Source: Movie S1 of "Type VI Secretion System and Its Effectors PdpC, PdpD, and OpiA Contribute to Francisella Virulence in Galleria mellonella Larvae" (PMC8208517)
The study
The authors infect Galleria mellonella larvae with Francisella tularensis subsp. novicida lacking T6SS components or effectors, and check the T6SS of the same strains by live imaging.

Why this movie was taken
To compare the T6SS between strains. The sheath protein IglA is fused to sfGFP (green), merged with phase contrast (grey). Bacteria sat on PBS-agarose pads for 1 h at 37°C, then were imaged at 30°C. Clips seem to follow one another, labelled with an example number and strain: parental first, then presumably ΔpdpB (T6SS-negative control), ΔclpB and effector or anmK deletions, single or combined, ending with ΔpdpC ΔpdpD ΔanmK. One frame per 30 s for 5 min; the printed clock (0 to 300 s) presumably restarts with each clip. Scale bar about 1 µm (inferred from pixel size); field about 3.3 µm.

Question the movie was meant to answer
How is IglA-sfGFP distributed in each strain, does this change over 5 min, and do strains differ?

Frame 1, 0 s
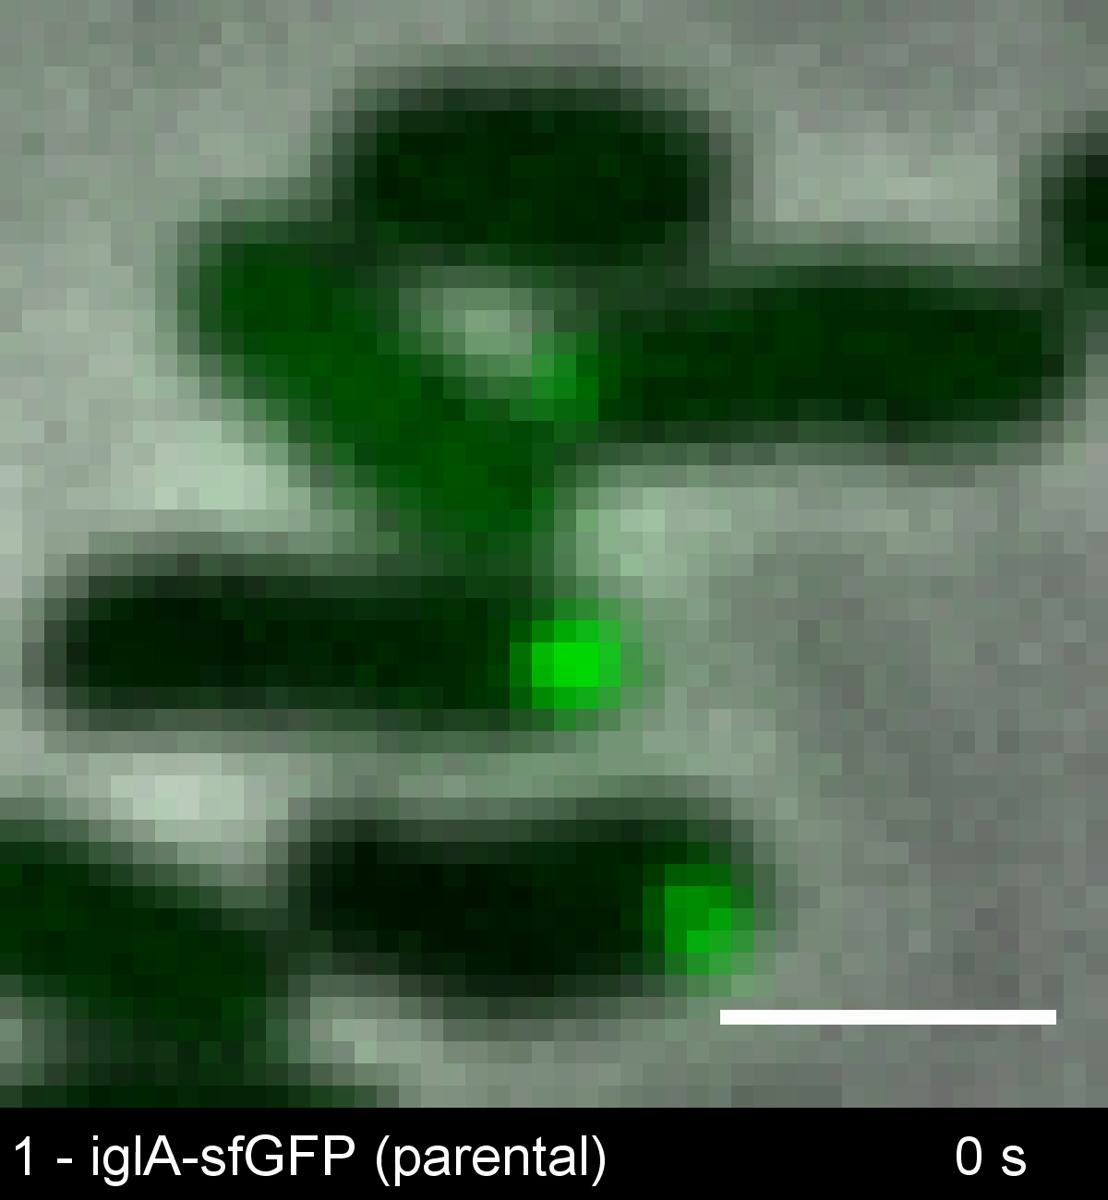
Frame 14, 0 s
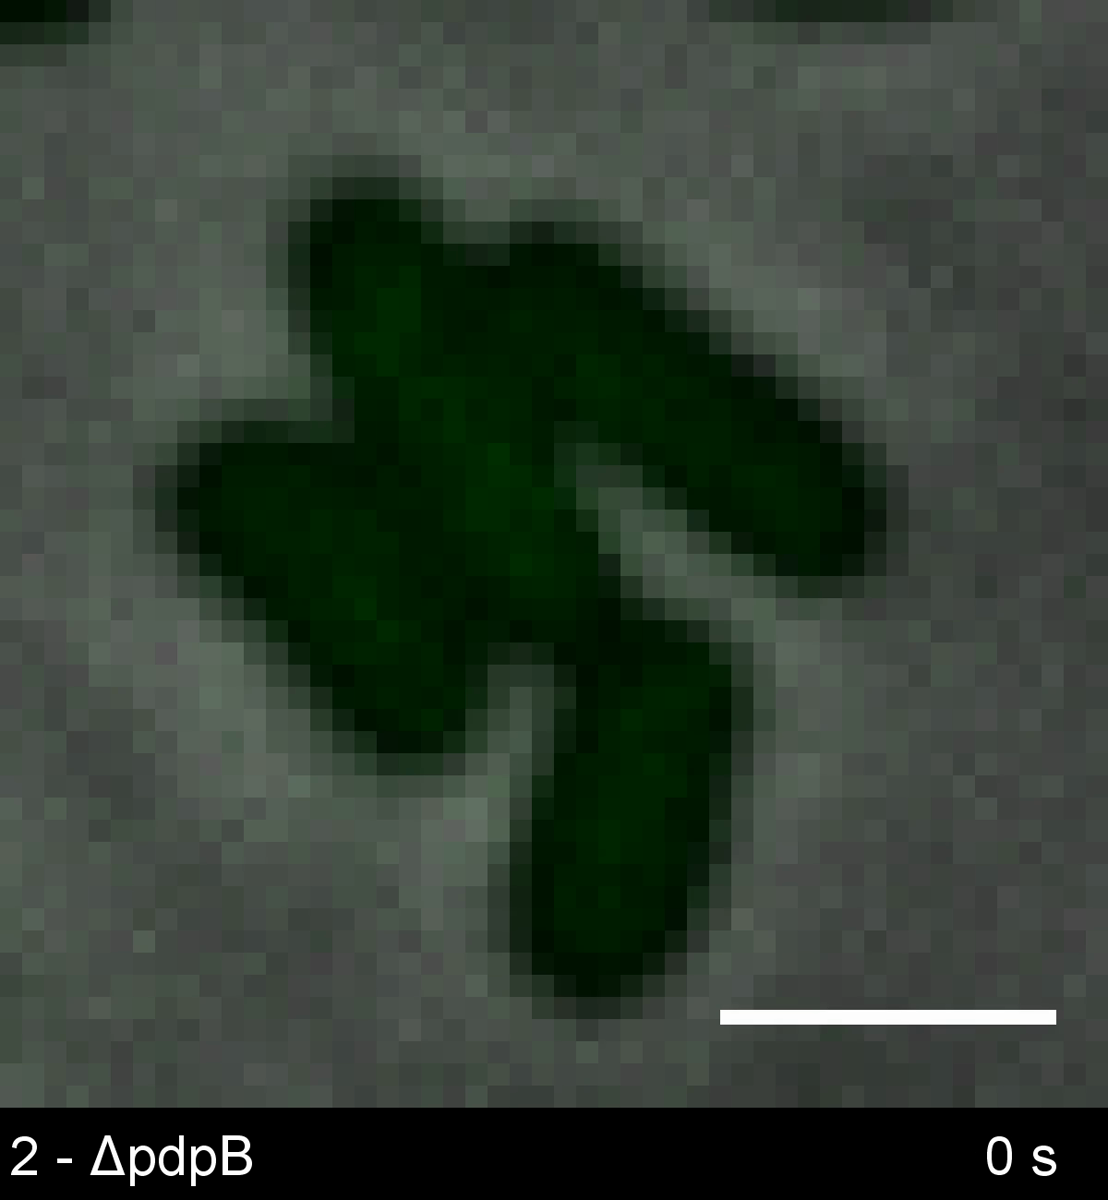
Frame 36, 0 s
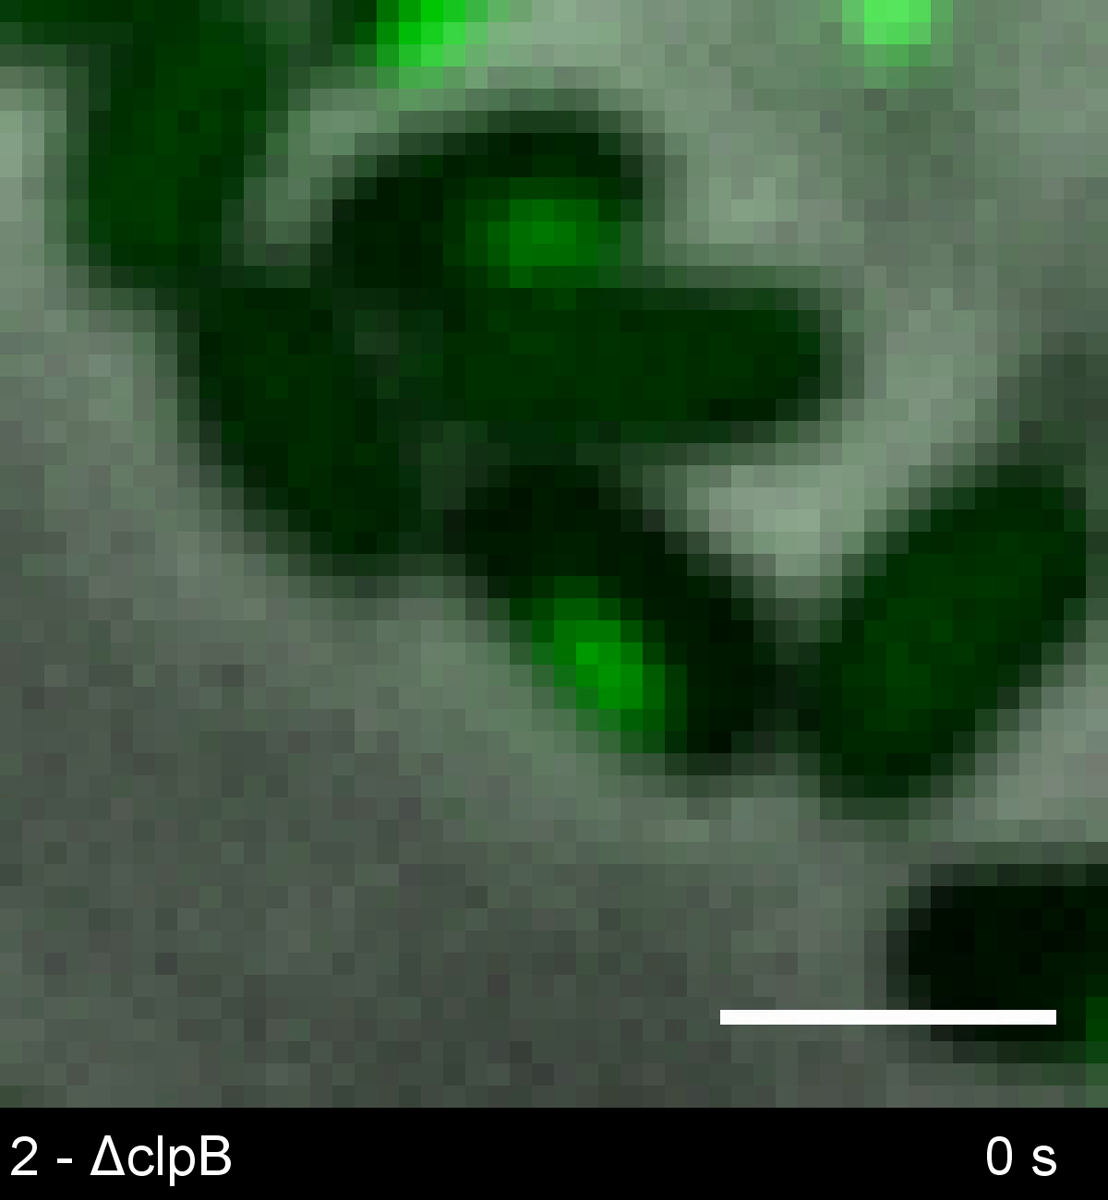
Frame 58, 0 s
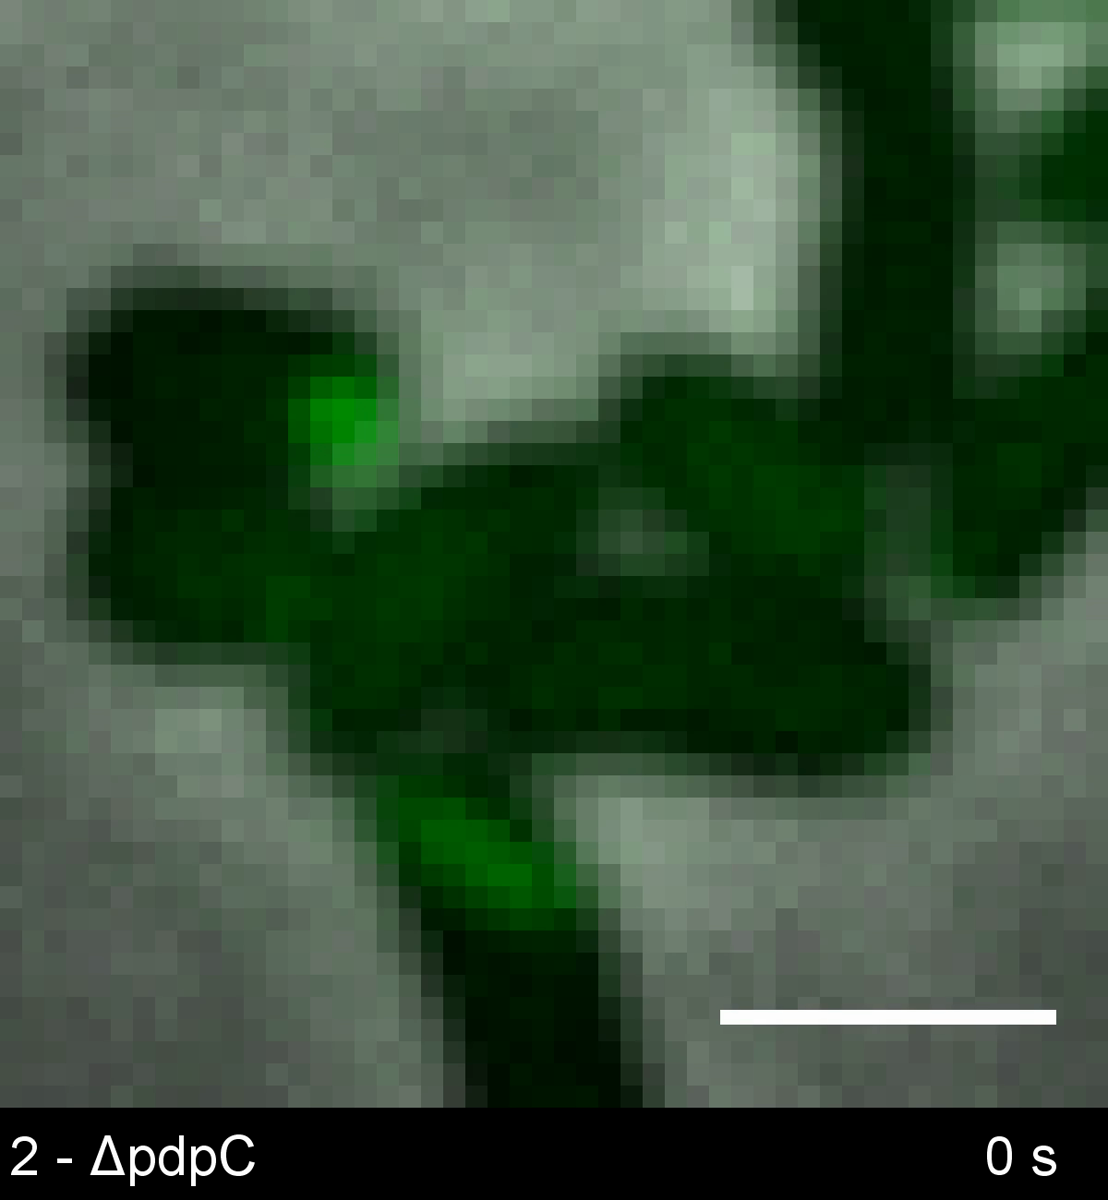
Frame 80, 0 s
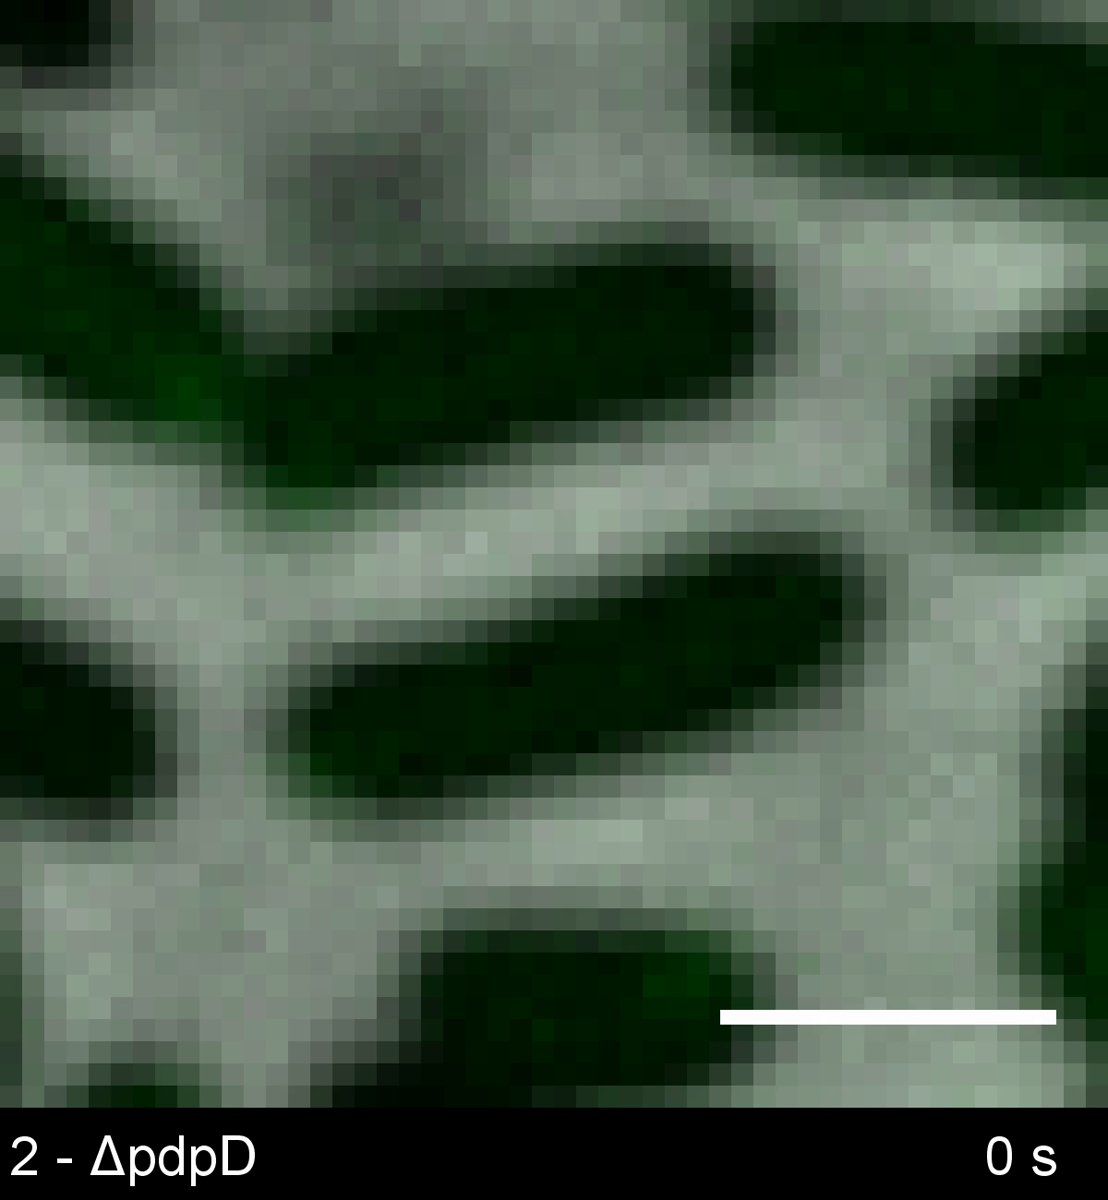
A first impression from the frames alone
ΔclpB cells split into locked and never-started states, which may record each cell's firing history. In both ΔclpB clips, rods either hold a bright focus in depleted cytosol or stay evenly diffuse, and no diffuse rod visibly starts a sheath in 300 s. In nearly every effector-deletion clip, by contrast, at least one cell starts or fires within 5 min. Spent sheaths are known not to be unfolded without ClpB, so one firing should mark a cell. Bacteria had already spent 1 h on the pad, so if all cells fired at a similar rate few unmarked rods should remain. Inference: part of the population is not competent to fire, or the diffuse rods are daughters that inherited no sheath and made new IglA. Only two selected clips are available.

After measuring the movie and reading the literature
A few diffuse ΔclpB cells do build sheaths
Bacteria lacking the recycling protein ClpB do look split into cells with a lasting bright sheath spot and evenly glowing cells, but in the wider movie at least 5 of about 860 spot-free cells built a new sheath within 5 minutes, so the evenly glowing cells are not all permanently silent.

What cannot be tested comes first: whether diffuse ΔclpB cells are non-competent, or daughters without an inherited sheath, needs lineages over an hour and a translation block. Five-minute clips cannot decide.

Francisella builds a contractile sheath, fires it, and uses ClpB to take the spent sheath apart. The first reader saw rods with lasting bright foci beside diffuse rods in two ΔclpB close-ups, saw no diffuse rod start, and proposed a firing record with a non-competent group.

The picture is right. In both clips foci persist for 11 frames, while 0 of 7 diffuse rods start. Foci move inside cells. In the wide-field movie 38% of 453 and 42% of 342 well-segmented ΔclpB cells have a focus at the start, and 43% and 41% never show one; ΔpdpB has almost none. Cytosol is dimmer on average beside a focus, with wide overlap.

The generalisation fails. In the same wide-field clips at least 5 of about 858 focus-free objects start a new sheath, as a dim spot that usually lengthens. That shows some diffuse cells are competent, not all. Synthetic foci were recovered 285 of 360 times in ΔclpB, so the low count is not simply blindness, though dim real events may be missed.

Two measurements lean the reader's way. About 99% of focus-free objects showed no start, and ΔclpB probably starts less often than parental: at most 9 of 517 against 13 of 381, with parental recovery lower in the other test (148 of 360). And about 1% per 5 min, if constant, cannot give 40% marked cells in an hour.

The contrast with effector mutants is weak. Those clips are described as examples of assemblies, so were probably selected, and the parental clips here are one frame each. Seven cells would often show nothing by chance (about 0.3 at the published parental rate, about 0.9 at the rate seen). Pad activation takes 30-60 min, so an hour need not mark everyone.

The foci are also an impure record. The 2017 study of this strain reports bright foci, occasional new sheaths that are never disassembled, and static foci even without PdpB. The source's Fig 1A shows sheath, aggregates and diffuse cells together.

Best account, about 75%: the known ΔclpB phenotype caught during incomplete accumulation. Falling activity, older foci, aggregates, inheritance and unequal competence remain untested. Only the counts are new.

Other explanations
(1) Some foci are static IglA aggregates, not spent sheaths. FOR: non-dynamic foci form in ΔclpB/pdpB; source Fig 1A labels foci 'sfGFP aggregates'. AGAINST: some new foci elongate as sheaths. Contributor about 60%; whole account about 10%. Untested here.
(2) A truly non-competent subpopulation. FOR: roughly 99% of focus-free ΔclpB objects showed no start in 5 min; conversion too slow for the 40% marked if constant. AGAINST: some do start; most parental cells also do not start in 5 min (13 of 381 did); IglA level in diffuse ΔclpB cells shows no separate class. About 20% as an important factor; untested.
(3) Diffuse daughters without an inherited focus. No lineage can be followed in 5 min. About 20% as a contributor; untested.
(4) Display, drift or segmentation artefact. AGAINST: near absent in ΔpdpB with the same analysis, drift at most 0.2 px, stable levels. About 2%. Brightness not compared across strains.

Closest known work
Nearest: PMC5481754 (opened), origin of the same ΔclpB strain. Same: bright lasting foci, occasional new sheaths that remain after contraction, static foci without PdpB. Left as new here: only a count, about 40% of ΔclpB cells with a focus and about 40% without, and at least 5 of about 858 starting in 5 min. PMC8208517 (source, opened): same states in Fig 1A, uncounted. PMC7182274 and PMC6063899 (keyword passages only): ClpB needed for secretion; no foci-per-cell data in those passages. PMC7909444 (abstract only): bistable Salmonella pathogenicity island expression, an analogy and not evidence.

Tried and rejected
Bright spots as a clean firing record (foci also form without PdpB). A first detector picked out-of-focus floating objects; a persistence rule was added. The per-cell test kept only as an upper bound for ΔclpB. Comparing raw detector counts between strains as rates: rejected after a check, because recovery is 79% in ΔclpB and 41% in parental. Whole-cell GFP totals not used, as neighbours and glare contaminate them. Literature searches on heterogeneity and ClpV-mutant foci found nothing closer.

